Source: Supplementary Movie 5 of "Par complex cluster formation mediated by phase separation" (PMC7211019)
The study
The authors ask how the polarity proteins Par3, Par6 and aPKC become concentrated in small regions of a cell. They work with purified proteins, COS7 cells and dividing Drosophila neuroblasts.

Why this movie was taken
It belongs to the test-tube experiments; there are no cells. Par3N (the N-terminal part of rat Par3: NTD plus PDZ1-3) and mouse Par6β, both recombinant, were mixed 1:1 (25 µM each according to the methods) and injected into a thin glass flow chamber at room temperature. The paper calls the round bodies droplets. A small fraction of Par3N carries iFluor 488 and a small fraction of Par6β carries Cy3. The frames seen show one panel with green signal only, presumably iFluor 488-Par3N; no separate Cy3 signal is apparent. Confocal microscopy. The related figure starts about 5 min after injection. The printed clock, read as h:min:s, runs from 0 to 9 min 36 s, about 9 s per frame. No scale bar is visible.

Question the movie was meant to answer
How do the droplets behave over several minutes in the presence of Par6β?

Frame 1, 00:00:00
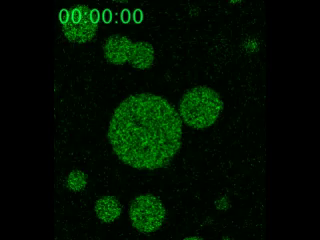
Par3N and Par6β have already demixed from solution into dense protein droplets, leaving a dilute phase between them that holds little labelled protein. The signal is presumably iFluor 488-Par3N, so it reports where the scaffold is; Par6β's position inside the droplets has to be inferred. From other work, the Par3 NTD self-associates head to tail into filaments, also when PDZ1-3 are attached (PMC5583741), and PDZ1 and PDZ3 bind Par6 with only micromolar affinity (PMC9573856). Par3N alone also forms droplets in the companion recording, so its self-association probably holds the condensate together, while each oligomer offers many weak docking sites that Par6β can occupy. In cells, such assembly could concentrate Par3, Par6 and aPKC in a cortical patch; here there is no membrane, aPKC or energy source, so only the proteins' own interactions act.

The experiment asks whether the condensate behaves as a liquid: do touching droplets merge and round up, or stick like a gel? Most droplets have circular outlines and a fairly even interior (the fine speckle is probably mostly detector noise), consistent with surface tension shaping a fluid. Two similar-sized droplets share a broad neck, caught either mid-fusion or stalled after sticking. The largest droplet, perhaps the product of earlier mergers, lies almost against a smaller neighbour but remains separate in this plane.

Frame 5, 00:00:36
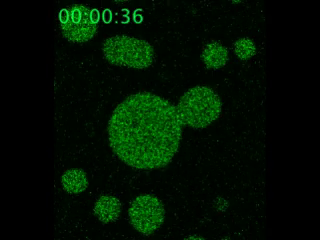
The condensate is flowing like a viscous liquid: the two necked droplets were mid-fusion, not stalled. Their waist fills over 36 s until they share one smooth, elongated outline, though they are not yet round. The largest droplet and its neighbour, separate in this plane at the start, are joined by a bridge within 9 s, and it is clearly broader by 36 s. Surface tension drives this, because the sharply curved cleft at the neck draws protein in and reduces exposed surface. For material to move, the contacts that knit Par3N oligomers together probably break and re-form; whether bound Par6β loosens or tightens them cannot be seen here. Rounding that takes tens of seconds suggests high viscosity relative to surface tension.

Two small droplets come into view near the merging pair and another's cross-section widens. They are most likely settling into the focal plane, since they sharpen gradually as a whole, though growth from the dilute phase cannot be excluded.

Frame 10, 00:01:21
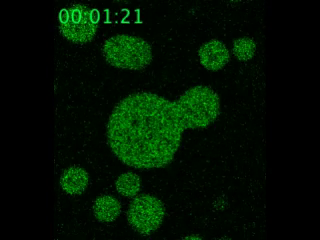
The two fusions continue as slow viscous relaxation. Surface tension keeps pulling Par3N-rich material into the neck between the largest droplet and its neighbour, so the neck widens by about a third and its cleft becomes shallower, although both lobes remain distinct. The earlier pair, already one body, rounds visibly: it shortens by about 6% and thickens by about 9%, so its length-to-width ratio falls from about 1.7 to 1.45, but it is still oval. In other condensates fusion time grows in proportion to droplet radius (PMC8514506), so a large droplet should take longer to absorb its partner. The slow rounding also fits a dense oligomer network whose bonds must repeatedly break and re-form.

A small droplet appears below the largest one within 9 s, already well formed, so it most likely sank or drifted into the focal plane rather than nucleating there. It then lies close to a larger droplet without a clear bridge.

Two or three small dim spots keep their places inside the largest droplet, the strongest with about half the signal around it, so they are probably not noise; they may be pockets of trapped dilute phase.

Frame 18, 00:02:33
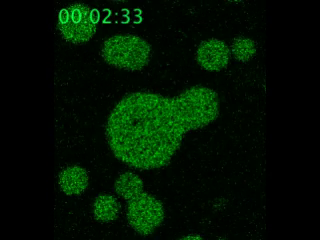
A third pair of condensates has begun to fuse. The small droplet below the largest one, still separate at 1:21, is bridged to its larger neighbour by about 1:48, and the neck is wider by 2:33. Once the surfaces meet, Par3N contacts can probably form across the interface within seconds, and surface tension then pulls protein into the cleft. The Par3N–Par6β droplets therefore remain able to coalesce minutes after mixing.

Reshaping is much slower than joining. The neck of the largest pair widens by only about a fifth over 72 s and its cleft becomes blunter, while the earlier fused oval rounds only a little more, from a length-to-width ratio of about 1.45 to 1.4. Tension has less to act on as curvature differences shrink, so slowing is expected. Adhesion to the glass or gradual stiffening of the oligomer network could also slow the oval, and this movie cannot separate them.

The dim spots in the largest droplet persist at nearly the same places, and the larger droplet of the upper-right couple has one too. This is consistent with trapped dilute pockets, and it suggests that the interior away from the neck is barely stirred.

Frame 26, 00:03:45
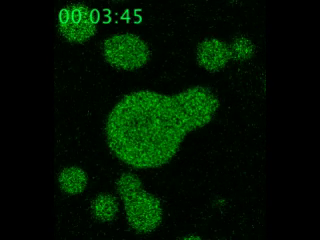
The condensates still flow and coalesce almost four minutes into the recording. In the newest fusion, below the largest droplet, the neck thickens until its sharp cleft becomes a shallow waist, while the smaller lobe narrows. Surface tension is probably filling the cleft and, because the smaller lobe curves more tightly and has higher internal pressure, pushing Par3N-rich material toward its partner.

The older fusions relax more slowly: the largest pair's neck broadens modestly, and the oval becomes slightly shorter and rounder. That continued rounding argues against the oval being fully gelled or pinned to the glass, though either could still slow it. Par3N–Par6β contacts are therefore probably still exchanging.

A fourth pair, at the upper right, now seems joined by a thin, faint bridge. The smaller partner is dim and soft-edged, probably partly out of focus, so contact is likely but fusion is not yet certain.

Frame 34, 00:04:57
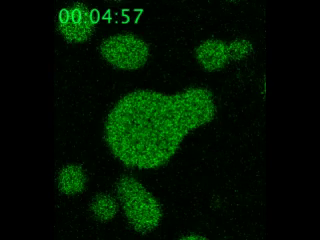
The newest fusion, below the largest droplet, has nearly completed its neck-filling phase. Par3N-rich material evens out between the two lobes, and their waist disappears into a smooth, tapered capsule by 4:57. In the largest pair, the neck broadens only slightly, by about 4%, the cleft flattens and the smaller lobe draws in a little, so that merger lags. This fits viscous relaxation, in which a larger body takes longer to reshape under the same surface tension, and suggests that the protein contacts are still rearranging.

The early oval is levelling off short of round. Its outline fluctuates between frames, but averaged over neighbouring frames its length-to-width ratio moves only from about 1.35 to 1.3, after falling from about 1.9 at the start. A viscous drop should keep approaching a circle, so glass adhesion, local stiffening or a flattened resting shape may be holding it.

The upper-right pair now shows broader contact, so joining is more likely. Its smaller partner remains dim and the cleft distinct, so fusion is slow or only partly in the focal plane.

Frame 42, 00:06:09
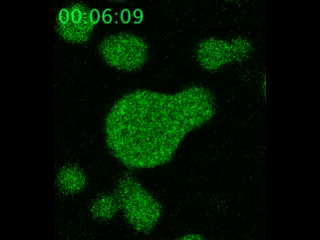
The condensates still join where they touch, but the large merged body has almost stopped reshaping. In the upper-right pair, Par3N signal fills more of the cleft and the bridge is slightly broader by 6:09, so these droplets are now probably fusing, although the smaller one stays dim and partly out of focus. The capsule below the largest droplet also gains a faint connection to the small round droplet beside it. This suggests new contact, with blur between close edges the main alternative. Its dim upper tip now lies very near the largest droplet, without a convincing bridge.

The largest pair keeps essentially the same neck and lobes over 72 s, and the oval stays at a length-to-width ratio of about 1.3. Slow viscous relaxation of a large body may still explain the first, but two bodies of very different size stalling together, both short of round, makes glass adhesion or stiffening of the Par3N–Par6β network more plausible. Surface binding can persist even if bulk flow is slowing.

The strongest dim spot in the largest droplet stays in place for most of this interval and fades near 6:00, while another emerges a short way off. Both are faintly present together, so they are separate pockets, and a slow shift of the optical section could reveal one and lose the other.

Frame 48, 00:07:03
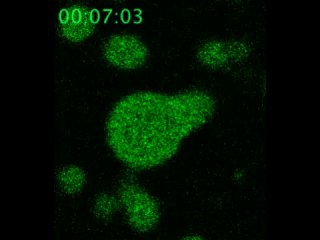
The largest condensate has stopped reshaping measurably at its neck, which keeps its width to within a few per cent. Its clefts look shallower and its outline more like a teardrop, but mainly because the smaller lobe's outer part recedes and its edge softens. A changing optical section explains that at least as well as flow of Par3N-rich material into the main body, so the near-standstill holds.

The small bodies fade together. The upper-right pair, the capsule's upper tip and the droplet beside it lose signal, while the oval's cross-section shrinks without becoming rounder. The core of the largest body instead keeps brightening, by about a quarter since the start, but does not grow. Bleaching therefore cannot explain the fading; small droplets leaving the focal plane is likelier than dissolving to feed the large one. The brighter core, with a slightly darker dilute phase, hints that the dense phase is still gaining Par3N or packing tighter, though imaging depth could contribute. Neither the upper-right fusion nor the capsule's side contact can be seen to advance.

A tiny Par3N body appears abruptly at 6:36 and then dims while holding its place, so it more likely arrived from solution and settled below the focal plane than formed and dissolved.

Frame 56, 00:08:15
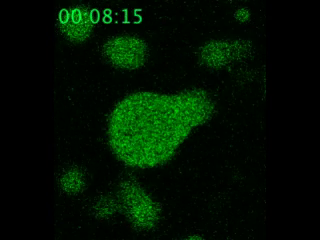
The largest condensate shows no measurable net flow in this interval: its neck keeps the same width and its main body does not enlarge. The flank below the neck looks straighter and the smaller lobe slimmer, as if Par3N-rich material were being drawn in. But the lobe loses cross-section without the neck gaining any, and the body's edges grow softer, so a shifting optical section is the simpler reading. Very slow absorption driven by the lobe's higher curvature cannot be excluded.

The small condensates keep dimming with blurred edges, while the core of the largest stays bright. If they rest on the glass, a focal plane drifting upward would lose the shorter ones first; slow dissolution is possible, but bleaching alone should dim the largest too. The capsule's contacts therefore cannot be judged, and the oval remains unrounded.

A small round droplet appears at the upper right by 8:06 and shifts inward within 9 s. It is probably drifting freely in the dilute phase, unlike the nearly stationary larger bodies, which may be settled or attached.

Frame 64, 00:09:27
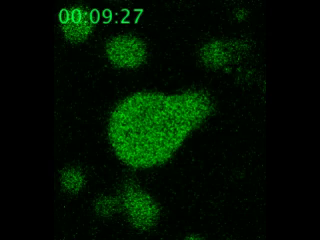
The Par3N–Par6β condensates stay a separate dense phase to nearly the end of the recording, but reshaping is now too slow to separate from scan-to-scan variation. The cleft below the largest pair's neck straightens, reappears at 8:51 and is shallow again at 9:27, while the neck itself keeps its width, so little net flow can be claimed. Sluggish relaxation or stiffening would both leave this teardrop. The oval also fluctuates without a clear trend.

A dim spot in the side of the largest droplet away from its partner stays in one place throughout the interval, with little more than half the signal around it when scans are averaged. That supports a real Par3N-poor pocket held in a stiff or very viscous interior.

The capsule looks more compact, but its upper tip is only haze and does not convincingly bridge to the largest body, so lost focus could mimic rounding. The small droplet at upper right has come to rest after its brief shift: it holds its place from 8:15 on while fading. It probably drifted in, settled or stuck to the glass and now lies below the focal plane, though dissolution remains possible.

Overall, the early fusions support liquid-like behaviour; the late slowing leaves the network's final material state open.

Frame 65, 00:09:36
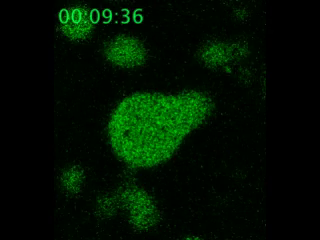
The Par3N–Par6β condensates do not measurably reshape over these last 9 s. The largest body keeps its teardrop outline, and the slightly clearer dip above its neck is within scan-to-scan variation, so neither flow nor its reversal can be claimed.

The dim spot in the largest droplet, on the side away from its partner, is still at the same place and shows here as a small, distinct hole in the Par3N signal. Its persistence strengthens the trapped-pocket idea: dilute phase enclosed in a viscous network would escape slowly. With one label visible, a pocket of other material that excludes Par3N is also possible.

The capsule and the droplet beside it stay hazy, so their contact remains unresolved. Overall, droplets that merged within minutes show that Par3N can form a fluid condensate with Par6β present. Par3N alone also fuses and keeps a waist for minutes in the companion recording, so coalescence itself does not need Par6β; what Par6β changes in speed or stiffness cannot be read from this movie.

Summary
Par3N and Par6β had already demixed into dense droplets before recording began. Self-associating Par3N, carrying many Par6 docking sites, probably forms the network, which surface tension shapes as a viscous fluid. The pair necked at 0:00 filled its waist by 0:36, becoming an oval whose length-to-width ratio fell from about 1.9 to 1.45 by 1:21 and levelled off near 1.3 by about 5:00. The largest droplet bridged to its neighbour within 9 s; their neck tripled to 2:33 and stopped widening at about 5:00, with the body still lobed. A third pair bridged by about 1:48 and formed a smooth capsule by 4:57. An upper-right pair probably joined by about 3:20. Contacts therefore formed quickly, while reshaping took minutes, as expected if protein bonds must break and re-form for material to flow. After about 5:00 reshaping nearly stopped: at 9:36 the largest body was still a teardrop and the oval was not round. Small droplets faded from about 7:00, most likely because they left the focal plane, while the largest droplet's core brightened steadily, by about a third over the movie.

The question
Partly answered. With Par6β present, touching droplets coalesce and flow, so the condensate behaves as a viscous liquid over the first minutes. The clearest evidence is the oval formed from the necked pair (0:00 to 0:36), the largest pair's widening neck (0:00, 2:33, 4:57) and the capsule (2:33 to 4:57). None of the followed fusions is seen to finish as a round droplet. The authors state that Par3N/Par6β droplets become gel-like over time, though some merge fully; the stall fits this, but the later frames cannot separate stiffening from glass adhesion or lost focus. Par3N alone also fuses into waisted bodies (Movie 4), so Par6β is not required for coalescence. In separate bleaching movies Par3N signal returns over about two minutes with or without Par6β (Movies 7 and 6), so the protein exchanges in both. Without matched scales or visible Cy3-Par6β, this movie cannot show how Par6β changes viscosity, or how it is distributed.

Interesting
First, the oval and the much larger pair both stall at about 5:00, short of round. Size-limited viscous flow alone should let the smaller one finish. Adhesion or an ageing network could stop both, although the large pair's neck had also nearly reached its smaller lobe's width. I am fairly sure of the plateau, unsure of the cause. Passivated glass, z-stacks and FRAP at different ages would test it.

Second, several small holes in Par3N signal sit at nearly fixed places inside the largest droplet for minutes. One is clear from the first minute to about 6:00; a different one emerges as it fades and lasts to the end, and both are faintly present together, so this is not one moving hole. A smaller droplet holds one too. I am confident they are real. They could be trapped dilute phase or Par3N-poor, perhaps Par6β-rich, pockets; in other condensates dilute pockets form when composition changes faster than protein can diffuse (PMC9908939). Two-colour z-stacks with an inert dye would test this.

Third, the largest droplet's core brightens while the dilute phase darkens slightly. The dense phase may still be gaining Par3N or packing tighter, which in simulations can arrest fusion (PMC11788481); a shifting imaging depth is the main alternative, so confidence is moderate. The fading of small droplets is best explained by focus, since the large one does not grow, but dissolution is possible. Total droplet volumes from z-stacks with focus lock would decide both.

